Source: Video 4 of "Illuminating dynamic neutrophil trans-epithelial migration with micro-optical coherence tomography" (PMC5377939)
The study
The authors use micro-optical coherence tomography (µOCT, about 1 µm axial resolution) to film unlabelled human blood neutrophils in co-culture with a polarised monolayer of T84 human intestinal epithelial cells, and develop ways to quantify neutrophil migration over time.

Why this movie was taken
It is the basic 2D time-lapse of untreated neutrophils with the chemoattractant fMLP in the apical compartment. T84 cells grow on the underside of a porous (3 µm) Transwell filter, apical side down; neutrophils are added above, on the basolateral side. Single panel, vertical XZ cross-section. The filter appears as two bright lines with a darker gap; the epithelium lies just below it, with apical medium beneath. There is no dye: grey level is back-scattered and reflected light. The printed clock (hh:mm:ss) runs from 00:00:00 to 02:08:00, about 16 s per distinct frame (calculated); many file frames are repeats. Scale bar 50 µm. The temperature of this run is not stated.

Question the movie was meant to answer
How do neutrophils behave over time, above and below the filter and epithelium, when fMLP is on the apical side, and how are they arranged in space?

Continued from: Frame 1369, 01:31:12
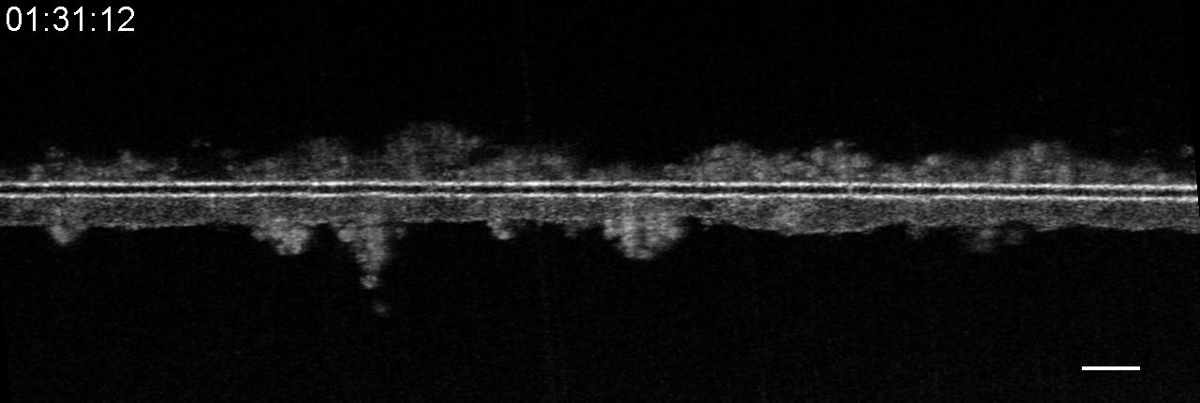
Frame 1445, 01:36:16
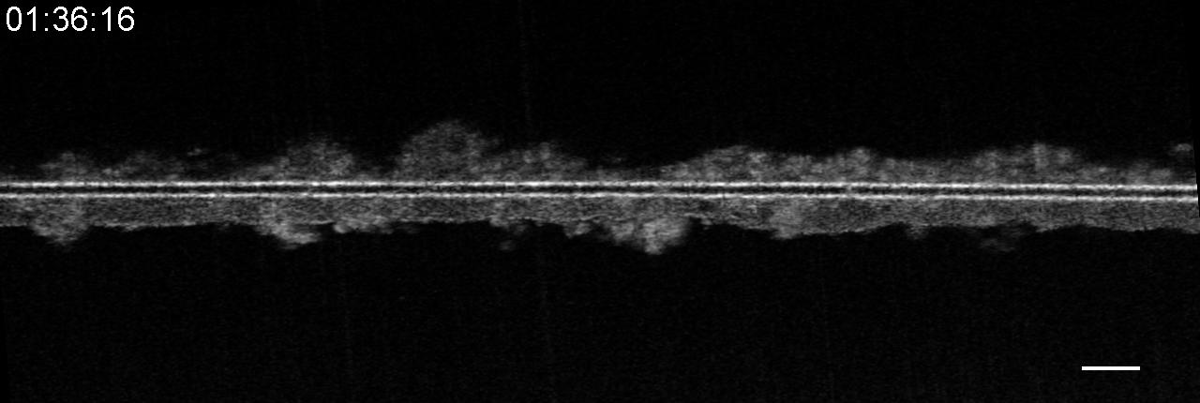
Neutrophils both fall from and withdraw out of view at the cluster beside the tallest basolateral mound. The body seen beyond its tip at 01:31:12 is a true release: it sinks to about 110 µm below the sheet at 01:31:28 and about 148 µm at 01:31:44, near 2.4 µm/s.

The long chain then rounds up: by 01:32:48 it is a mass nearly 50 µm wide, hanging by little visible contact. A small body beyond its tip holds its depth through 01:33:52 rather than sinking, so it is probably tethered out of plane. The mass re-joins the sheet, shrinks to about 30 µm deep by 01:34:40, and at 01:35:28 its lower part, roughly 35 µm across, is again nearly separate. At 01:36:00 that part dims to a sliver at almost the same depth, and by 01:36:16 it is gone, leaving a layer about one cell thick and 50 µm wide. No falling group follows, although one this size should stay in view long enough to be caught, so swinging or crawling out of plane fits better than detachment.

The site under the thin basolateral stretch keeps its cluster, the mounds persist, and the T84 sheet above the vanished group looks continuous.

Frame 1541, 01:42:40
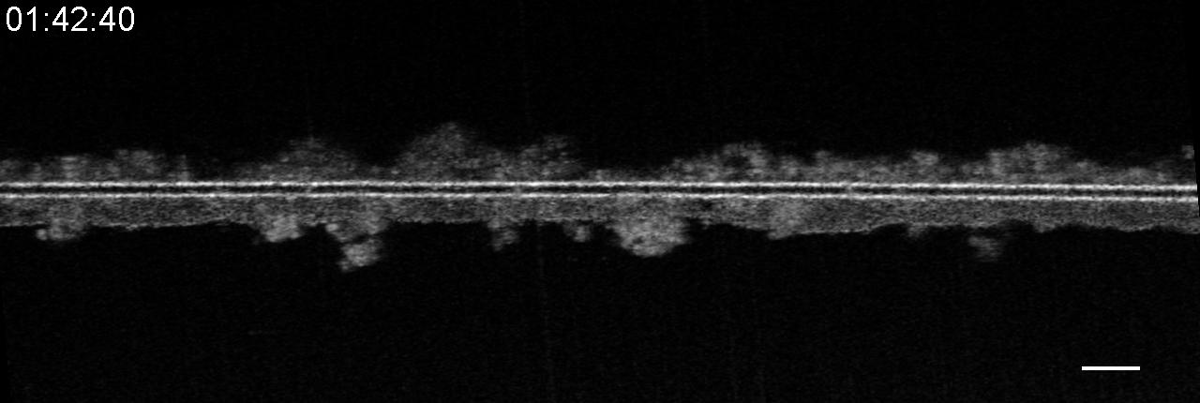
Neutrophils are gathering again below the site beside the tallest basolateral mound, after one more release. At 01:37:20 a body about 15–20 µm across lies roughly 50 µm below the sheet, and it sinks to about 90 µm at 01:37:36 and 136 µm at 01:37:52. About 2.7 µm/s fits a falling neutrophil or a few together, probably from this cluster, because the medium carries falling cells sideways from here.

Other bodies behave differently. From about 01:39:12 to 01:41:36, they recur 20–45 µm below the sheet, apparently unattached but not sinking, the last a chain about 35 µm long. By 01:42:40 a dense group roughly 30 µm wide occupies that position and meets the cluster, reaching over 40 µm deep. Freely sinking cells would not linger like this, so out-of-plane tethers are likely. This supports my 01:36:16 reading: the vanished group probably moved out of plane, and part of it may now be returning. Newly crossed cells could also contribute.

The site under the thin basolateral stretch becomes rounder and more compact, about 60 µm wide, while the outermost cluster deepens until 01:40:32 and then partly shrinks. Basolateral mounds and the T84 sheet persist.

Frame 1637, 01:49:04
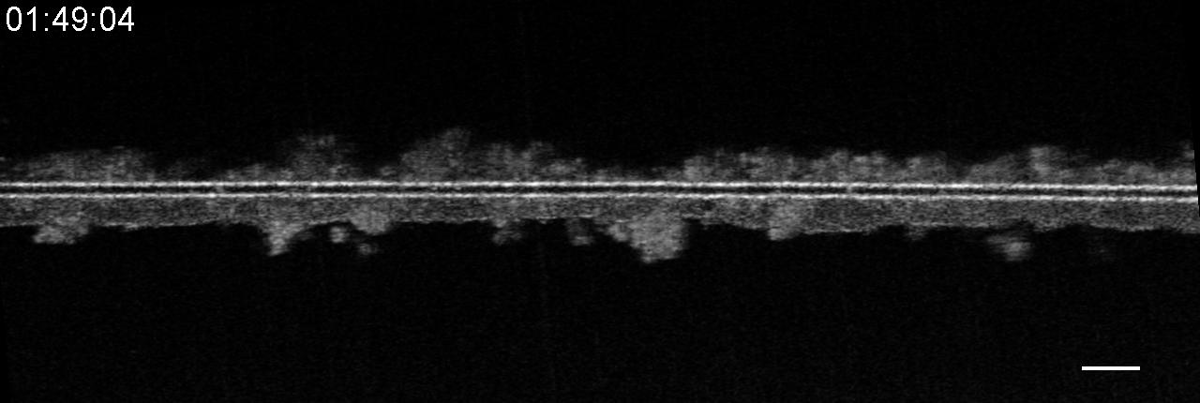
Neutrophils beside the tallest basolateral mound are again alternating between extension and withdrawal, with no net build-up. The group that reached about 40 µm below the sheet shrinks by 01:43:44 and is gone by 01:44:48, leaving a compact mass less than 20 µm deep. Nothing falls through the medium beneath, so its cells more likely crawled back or moved out of plane than dropped.

That mass splits into two lobes, re-joins, then becomes a rounded body set partly within the sheet, perhaps with fresh cells arriving from the epithelium. A detached-looking body recurs beneath it: faint and about 35–40 µm down at 01:46:56, then about 12 µm across and closer by 01:48:00–01:49:04. If it is one cell, its approach argues against sinking and supports an out-of-plane tether.

Under the thin basolateral stretch, the cluster squares up by 01:45:52, then regains a side shoulder and reaches roughly 30 µm deep. Beyond it, the outermost cluster enlarges, and a separate body appears farther along at 01:48:00, fading by 01:49:04. Basolateral mounds remain, and the T84 sheet shows no gross breach.

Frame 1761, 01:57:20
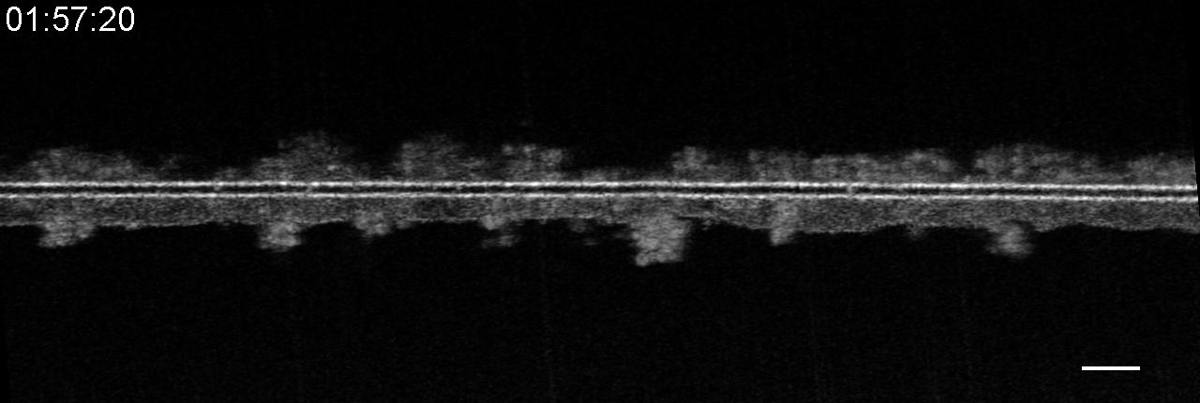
Neutrophils are now being released repeatedly, and from several sites. At 01:49:52 a single-cell-sized lobe sits on the flank of the neighbouring cluster; by 01:50:08 it has probably become the free body, about 15–20 µm across, that sinks from about 44 to 125 µm below the sheet by 01:50:40. Under the thin basolateral stretch, a body leaves at 01:51:44 and reaches about 125 µm by 01:52:16. From the cluster beside the tallest basolateral mound, a side arm gathers into a lobe, hangs loose at 01:52:16, and by 01:52:32–01:52:48 is falling as a mass about 35 µm across. Another body from near this cluster sinks from 53 to 130 µm between 01:56:32 and 01:57:04. The smaller bodies fall at about 2.5 µm/s and the large mass at nearly 4 µm/s, as expected if larger groups sink faster. The lingering body close beneath this cluster persists through the first fall, so it was not the source.

The cluster under the thin stretch loses its side shoulder and narrows from about 60 to 45 µm, yet stays 35–40 µm deep. The outermost cluster fades around 01:51:44, then rebuilds, so sites still act independently.

Basolateral neutrophils now form mounds with clearer gaps between them, which favours continued aggregation, perhaps with local drainage. Reserves remain, and the T84 sheet shows no gross breach.

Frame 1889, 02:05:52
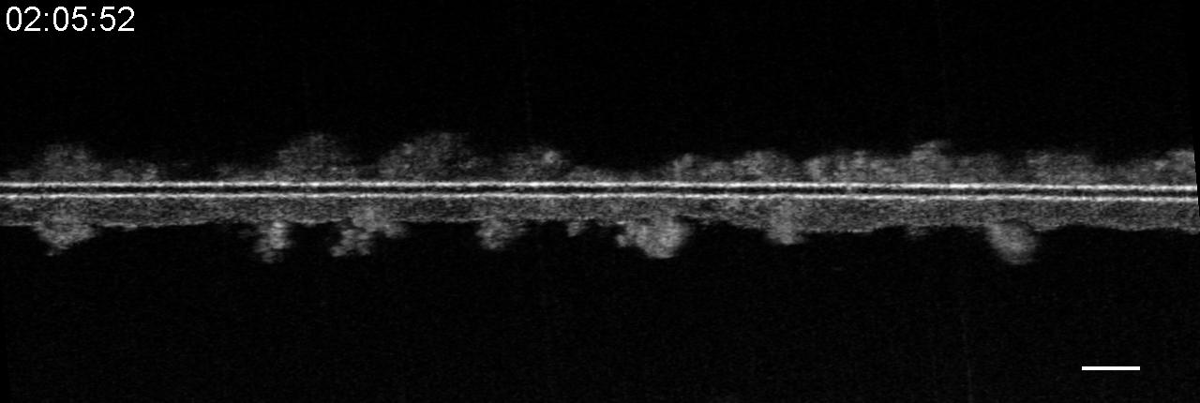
Neutrophils are rebuilding the cluster beside the tallest basolateral mound, so this crossing site is still usable after two hours. Its strongly scattering column thickens within the T84 sheet by 02:02:56, which fits fresh cells arriving from above. The cluster first flattens along the sheet, then grows into a lobed chain about 30 µm deep. The chain's lower part appears at 02:01:36 as a faint, separate body and sharpens as it joins the cluster, again supporting cells moving in from out of plane.

Release continues from the site under the thin basolateral stretch: a body about 12–15 µm across lies below its tip at 01:58:56, about 48 µm under the sheet, and sinks to about 137 µm by 01:59:44. Near 1.9 µm/s, this fits a single neutrophil. The cluster then shortens to about 30 µm and broadens to roughly 60 µm, suggesting sideways crawling as well as loss. The outermost cluster beyond it rounds into a dense ball, as strong cell-to-cell adhesion would produce, while the neighbouring cluster loosens into lobes.

Other specks in the medium are faint and could be debris. Basolateral mounds persist, and the apical outline between sites stays continuous.

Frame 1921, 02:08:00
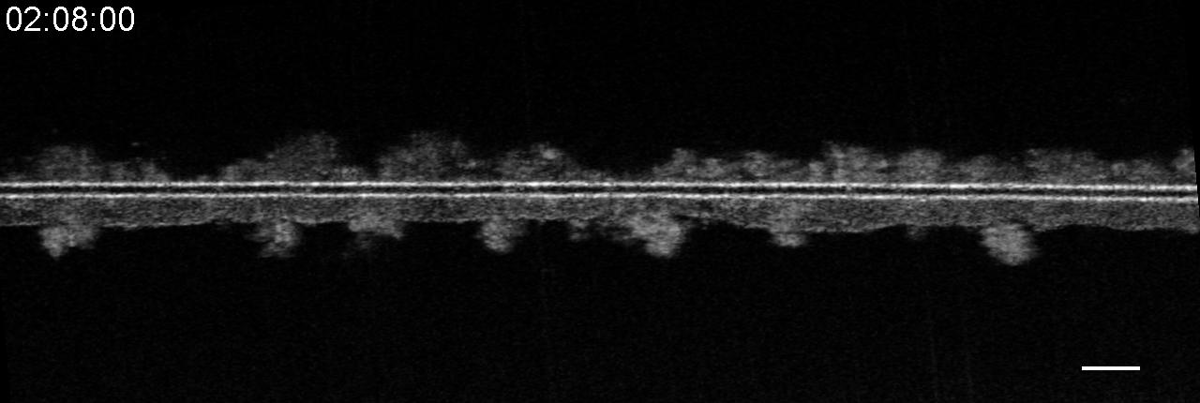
Neutrophils end the recording still clustered on both sides of the barrier and still moving at the apical surface. Beside the tallest basolateral mound, the lobed chain first gathers into a narrower stalk about 30 µm deep by 02:07:12. The stalk then fades within a minute, leaving a compact group reaching about 15 µm below the sheet. Because it dims in place and nothing appears in the medium beneath, cells swinging or crawling out of plane fit better than release, though a fast fall could be missed. The scattering column within the sheet is still detectable but much weaker than at its peak around 00:37, so fewer neutrophils are probably in transit there. The other main clusters change little.

Over two hours, then, neutrophils formed basolateral mounds and appeared apically at a few recurring sites. Many clung to one another or the epithelium, while single cells and small groups repeatedly let go and sank away, mostly in the second hour. The T84 sheet showed no gross breach. One plane cannot give the total number that crossed or were released, and without an fMLP-free control, this movie alone cannot attribute the crossing to fMLP.

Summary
Human neutrophils settle on the basolateral side of a T84 epithelium with fMLP beyond it. In other work, they cross the filter pores and pass between epithelial cells by CD11b/CD18-dependent adhesion (PMC10077474). Here sedimentation ended by about 00:02:40, and the layer then reorganised into mounds, probably through crawling and mutual adhesion. From about 00:15:28, strongly scattering columns developed within the sheet, probably neutrophils in transit. Apical bulges exceeded single-cell size by 00:35:44, and by 00:46:24 one cluster overhung neighbouring epithelium, which suggests exited cells. Clusters then remodelled rather than simply growing: chains extended and collapsed, and bodies lingering beneath them suggest tethers outside the plane. Release is also visible. Twelve bodies, from single cells to groups about 35 µm across, appeared below clusters and passed down through the medium, one from 00:42:08, one from 01:11:44 and ten after 01:17. Most could be followed sinking at roughly 1–4 µm/s. The columns at the two most active early sites dimmed during the second hour, which suggests less traffic there, while another column stayed strong. At 02:08:00, several apical clusters hung beneath an epithelium without a gross breach, while basolateral neutrophils remained plentiful.

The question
The movie answers much of it. It shows the spatial arrangement well: an initially grainy basolateral layer (00:00:00) becomes mounds, and apical material appears at discrete sites rather than evenly (00:35:44, 01:12:48). By 02:08:00 about seven apical clusters lie along roughly 1 mm, some beneath mounds and others beneath gaps or mound edges. It also shows timing: probable entry from about 00:15:28, apical accumulation by 00:35–00:46, then turnover with repeated detachment, most of it after 01:17. Passage of individual cells through the sheet and total numbers crossed or released remain unresolved because the cells are unlabelled and can leave the single plane. Without an fMLP-free control, fMLP's role is not tested.

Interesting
First, crossing sites may be predetermined. Small apical bodies at 00:00:00 lie close to several later clusters, although at least one such body never becomes a cluster. They could mark weak junctions, dying epithelial cells or very early crossers. The coincidence is visible; its cause is uncertain. Mapping junctions and cell death before adding neutrophils, then comparing the later sites with chance, would test this.

Second, neutrophils stay attached after crossing, in lobed clusters and chains, yet clusters also shed cells singly and in groups. Group falls show that cohesion between cells can outlast their grip on the rest of the cluster. CD18 integrins seem an unlikely sole anchor: in the paper's companion anti-CD18 movie a large cluster keeps hanging to the end. Blocking CD18 may instead hinder letting go. I am confident of retention and release, but not of the mechanism. Volumetric imaging of labelled cells, with adhesion molecules blocked only after crossing, would help.

Third, basolateral mounds form after settling, with gaps near some crossing sites. This resembles swarming, which elsewhere is coordinated by leukotriene B4 (PMC7372224), and the gaps could reflect drainage or contraction. Aggregation is likely; a link to crossing is only suggestive. Blocking leukotriene B4 signalling, omitting fMLP and tracking sparse labelled cells would separate these possibilities.

